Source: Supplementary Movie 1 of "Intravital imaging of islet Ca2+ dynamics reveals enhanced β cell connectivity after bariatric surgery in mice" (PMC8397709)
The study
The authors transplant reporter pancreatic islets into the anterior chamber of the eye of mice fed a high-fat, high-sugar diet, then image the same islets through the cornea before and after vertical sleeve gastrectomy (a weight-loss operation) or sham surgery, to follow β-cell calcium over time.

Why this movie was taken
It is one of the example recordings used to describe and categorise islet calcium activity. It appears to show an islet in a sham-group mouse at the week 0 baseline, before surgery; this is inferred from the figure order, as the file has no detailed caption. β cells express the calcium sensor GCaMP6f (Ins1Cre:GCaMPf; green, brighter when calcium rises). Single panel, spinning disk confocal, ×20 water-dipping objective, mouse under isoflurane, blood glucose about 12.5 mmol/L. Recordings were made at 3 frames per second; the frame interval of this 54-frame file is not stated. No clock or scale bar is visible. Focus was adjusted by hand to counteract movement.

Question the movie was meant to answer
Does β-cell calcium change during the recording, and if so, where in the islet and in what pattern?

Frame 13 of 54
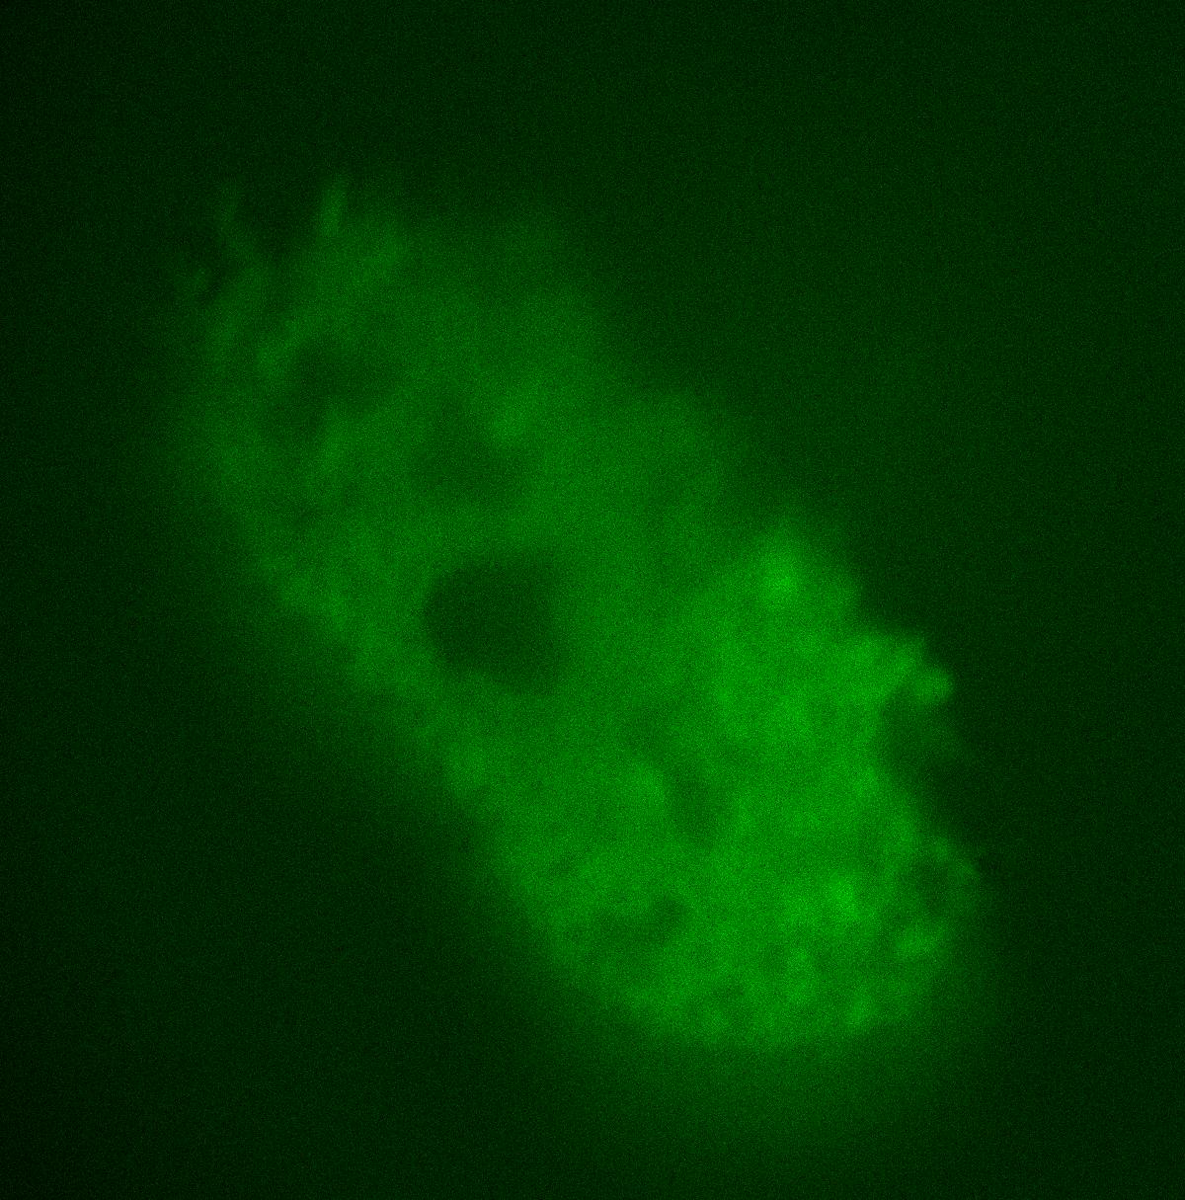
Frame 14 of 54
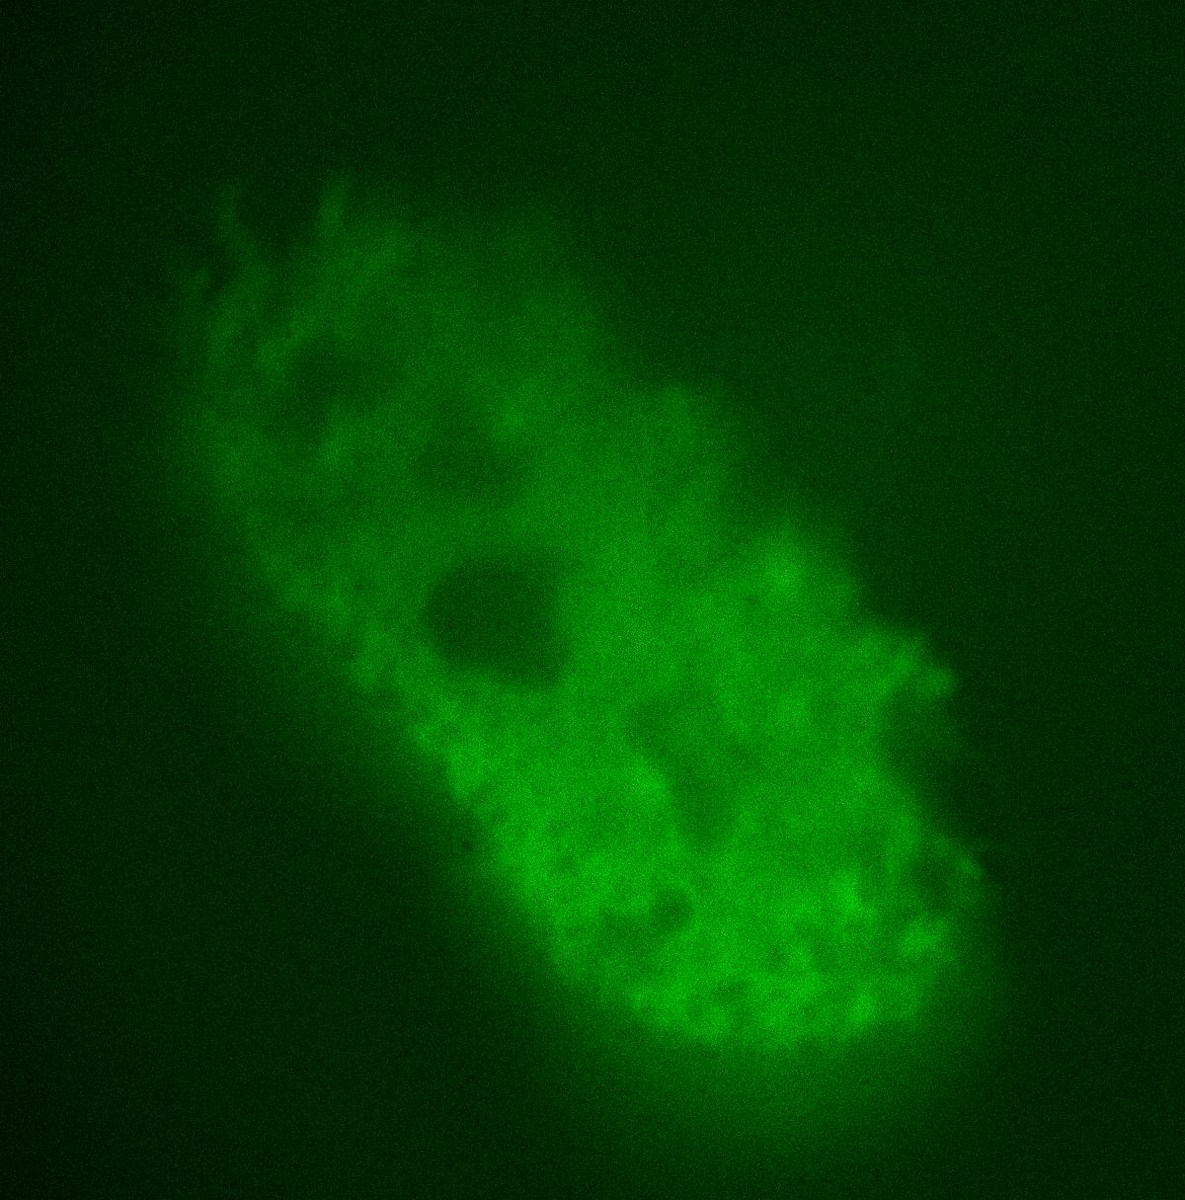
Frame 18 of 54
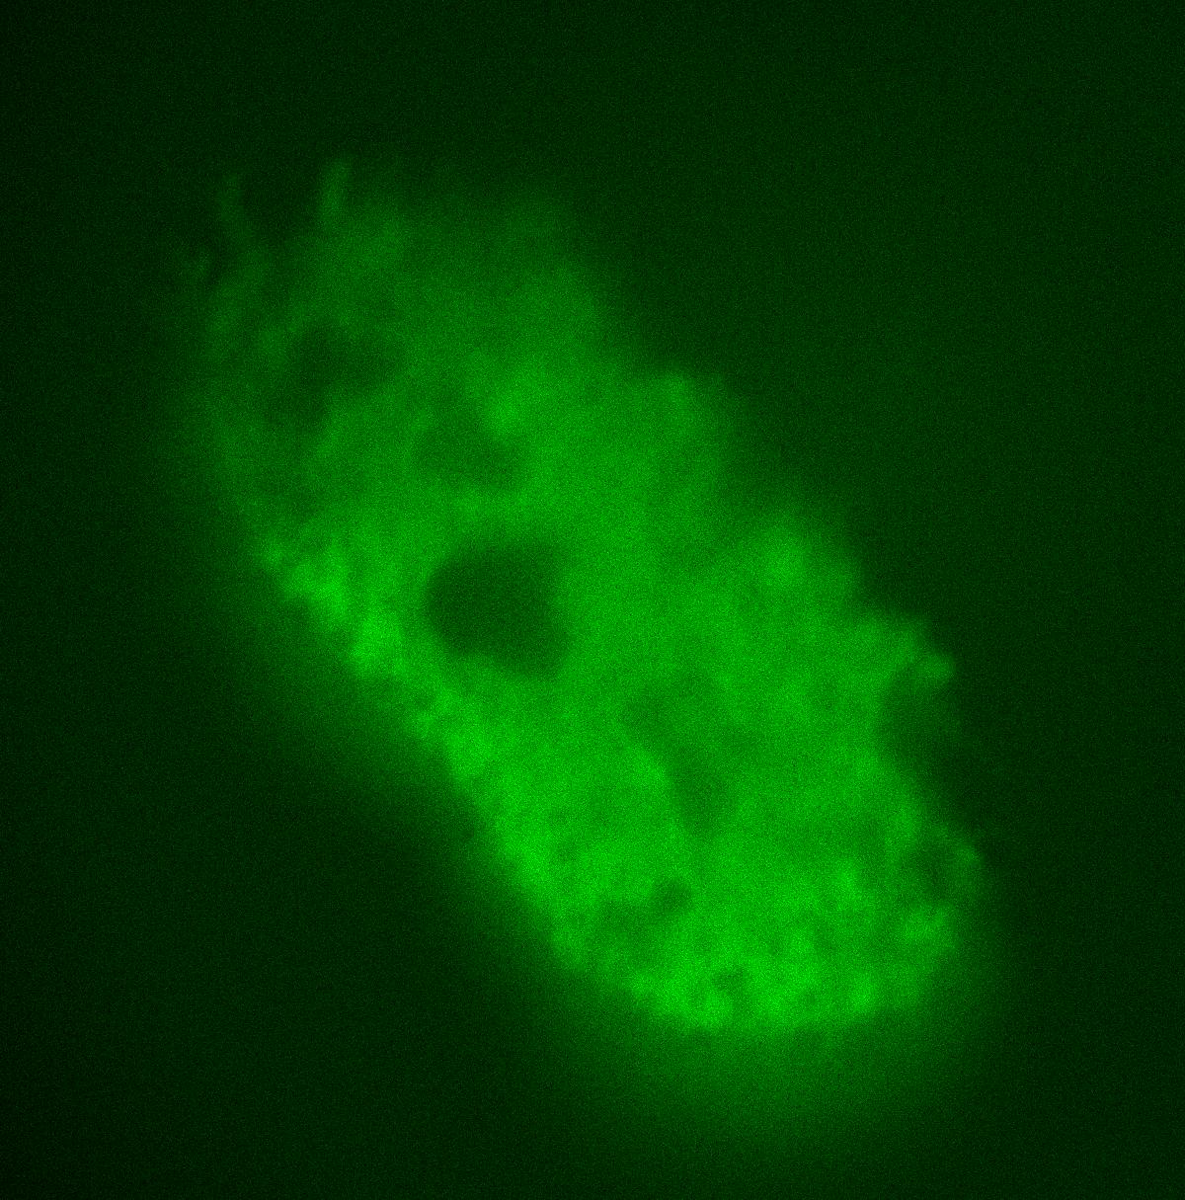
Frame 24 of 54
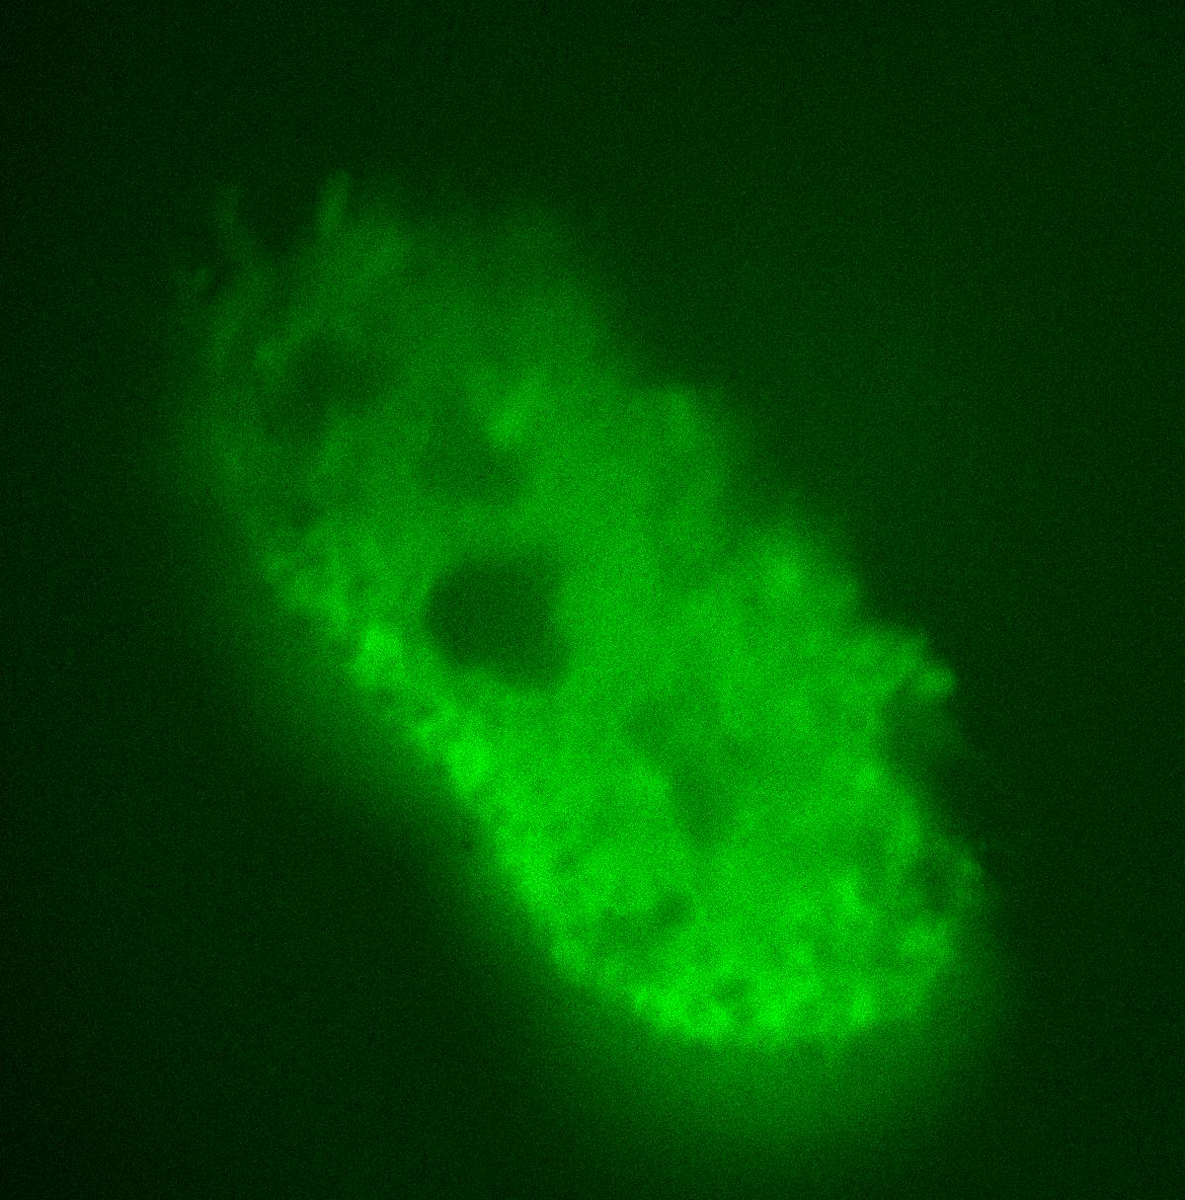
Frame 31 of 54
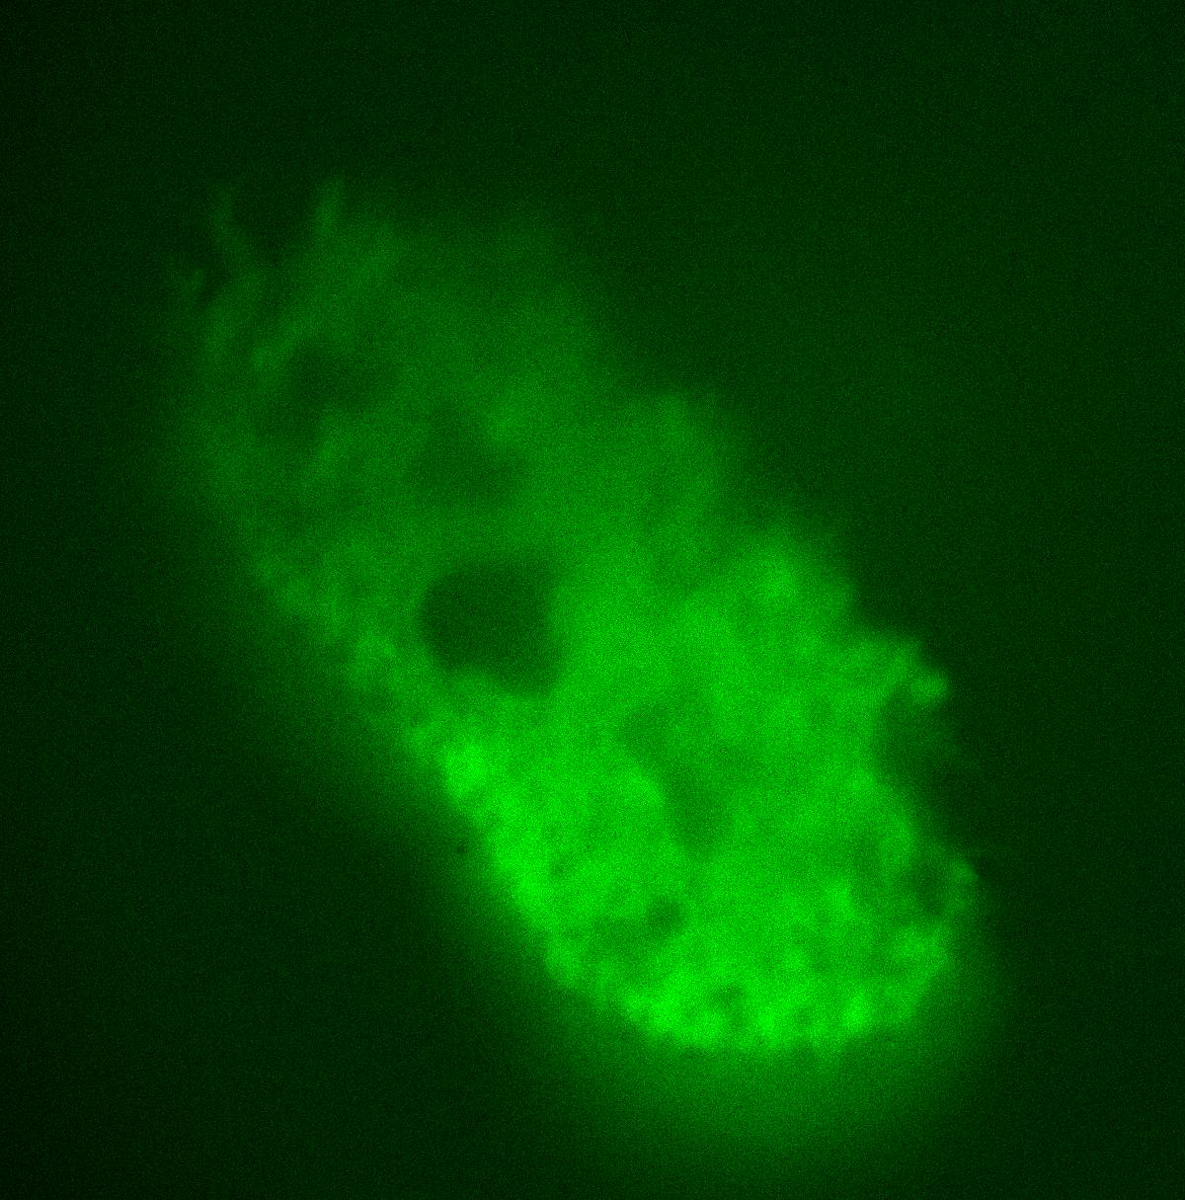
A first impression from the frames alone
Late-recruited β cells switch off first, so recovery runs back toward the region that rose first. The frames show the rounded half rising at frames 11–14 and the far side at 15–18. The far end then recovers from about frame 23, and a recovery border moves toward the rounded half through frame 38. If a wave has a fixed active-phase length, the first cells on should be the first off. Here active duration is graded along the islet. Inference: there may be a regional gradient in KATP closure, glucose metabolism or perfusion, or the far side may have been driven above threshold only by current from the rounded half and lost that support cell by cell. In the second case the far side is a passive follower and the border marks where coupling current no longer suffices.

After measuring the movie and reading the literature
Last islet cells on switch off first
In one calcium wave in one living mouse islet, calcium rose from one end to the other in a few frames, then fell at the far end first, and the edge of the active zone drew back toward where the wave began before the starting half switched off together.

What cannot be shown comes first. This is one wave in one islet. None of the three other movies in which both rise and fall could be timed repeats it clearly (rho -0.25, -0.16, +0.13), including the same islet at week 4. No voltage, fuel, flow or coupling was measured, so the cause is untested.

The event itself is real. After registration and flicker correction, calcium first rises at the upper-right edge of the rounded half at frame 12, fills that half by frame 14 and reaches the far end by about frame 17. The far end falls first, near frame 25, the tissue beside the central gap near 29-37, and the rounded half at 45-48. Active duration grows from about 8 to 34 frames. Onset and offset are inversely ordered (rho -0.83; -0.97 in the far half), but the rounded half has little order (-0.22), and a cruder timing rule gave only -0.41.

The falling edge moves. Its half-plateau position draws back quickly at frames 26-28, then slows, with little movement from 36 to 43, before a joint collapse. Cell-scale texture falls in the same order. Not everything is tidy: the steepest point moves in jumps, and the middle strip dims slowly, so blur or mixed cells contribute there. Texture correlation falls to 0.78 late, after the far-end fall.

A reasonable guess is graded drive: weakly excitable tissue is recruited by its neighbours but cannot stay active. The rounded half's calcium is still at plateau when the far end falls, so a drop in the driver's calcium is not the trigger; a weakening current is not excluded. The far half is again weak at week 4, but depth or focus could explain that.

The paper describes a full wave starting bottom right and, in the passages read, says nothing of offset. Its Fig. 2a(i) shows slow recruitment and a near-joint fall, unlike this movie played forwards. A flexible fit to traces read by eye prefers reversed playback (R2 0.85 against 0.48), whereas the sharp rise and exponential tail favour forward. First on, last off survives either direction; fast advance and slow retreat do not.

The nearest paper opened defines early-phase cells as first to depolarise and first to repolarise. What is left as new is a single in vivo counterexample. The full recording, several cycles long, would decide whether the border slows at the same place each time.

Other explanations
(1) Focus or motion alone, about 5%. Against: around the far-end fall (frames 25-29) regional texture correlation is 0.86-0.91, and the far end returns to 1.00 of its baseline while the rounded half is 1.8-2 times baseline. For: correlation falls to 0.78-0.81 later.

(2) Haze or threshold artefact of low far-end amplitude, about 10%. Against: each block is scaled to its own plateau, derivative timing and cell-scale texture agree, the border position moves. For: slow dimming and a broad transition in the middle strip.

(3) Passive follower losing support, about 15%. Against its strict form: the rounded half's calcium is still at plateau when the far end falls, so a loss of calcium activity in the driver is not the trigger. Its current was not measured, so a weakening supply is not excluded.

(4) An active repolarisation wave started at the far end, about 10%. Against: strong slowing from frame 34 to 43. For: a fast first stretch at frames 26-28.

(5) Chance, or cells out of the imaged plane setting the order, about 10%. One plane and one event cannot exclude it.

Separate doubt, playback or episode: Fig. 2a(i) traces fit this movie backwards at two frames per sample (R2 0.85) better than forwards (0.48). The fit was flexible, the traces were read by eye, and area 3 fits only 0.65. For forward playback: sharp rise and exponential-looking fall (tau 2.1 frames), as in Movie 6. Not settled. Reversal would keep first on, last off, but swap the fast and slow edges.

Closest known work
Nearest opened: PMC11820133 (passages), light-sheet imaging of isolated islets. It defines early-phase cells as first to depolarise and first to repolarise, finds them at the islet periphery, and reports that glucokinase activation lengthens the active phase. It also separates cells that depolarise first from those that do both first. Same: peripheral origin of the wave. What is left as new: one in vivo event in which offset order is the reverse of onset order.

PMC3554663 (opened by passages): slices; waves at about 80 um/s; deactivation after glucose is lowered has no clear spatial pattern. Differs: stimulus withdrawal. PMC8988149 (opened by passages): per-cell activation and deactivation delays and oscillation durations, no retreating border in the passages read.

Not opened, seen as search abstracts only: PMC3855743 (voltage and calcium), PMC8118513 (small subpopulations), PMC10494243 (activation and deactivation), PMC5743929 (heterogeneity model), PMC11996457 and PMC11177084 (in-eye imaging). PMC3855743 and PMC10494243 could contain a closer match.

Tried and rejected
Global-maximum timing (rho -0.41, false late onsets in the lower end) was replaced by the common frame 18-22 plateau; both are reported. Focus, flicker, saturation and haze were tested and not accepted as sole causes. Matching Fig. 2a(i) to movie frames was inconclusive and leans toward reversed playback. Repeats in Movies 2, 4 and 6 were tested and failed. Movie 5 could not be timed because registration failed late. My first version cited texture correlation of 0.85 or more: that was the whole-islet value; the regional minimum is 0.78.

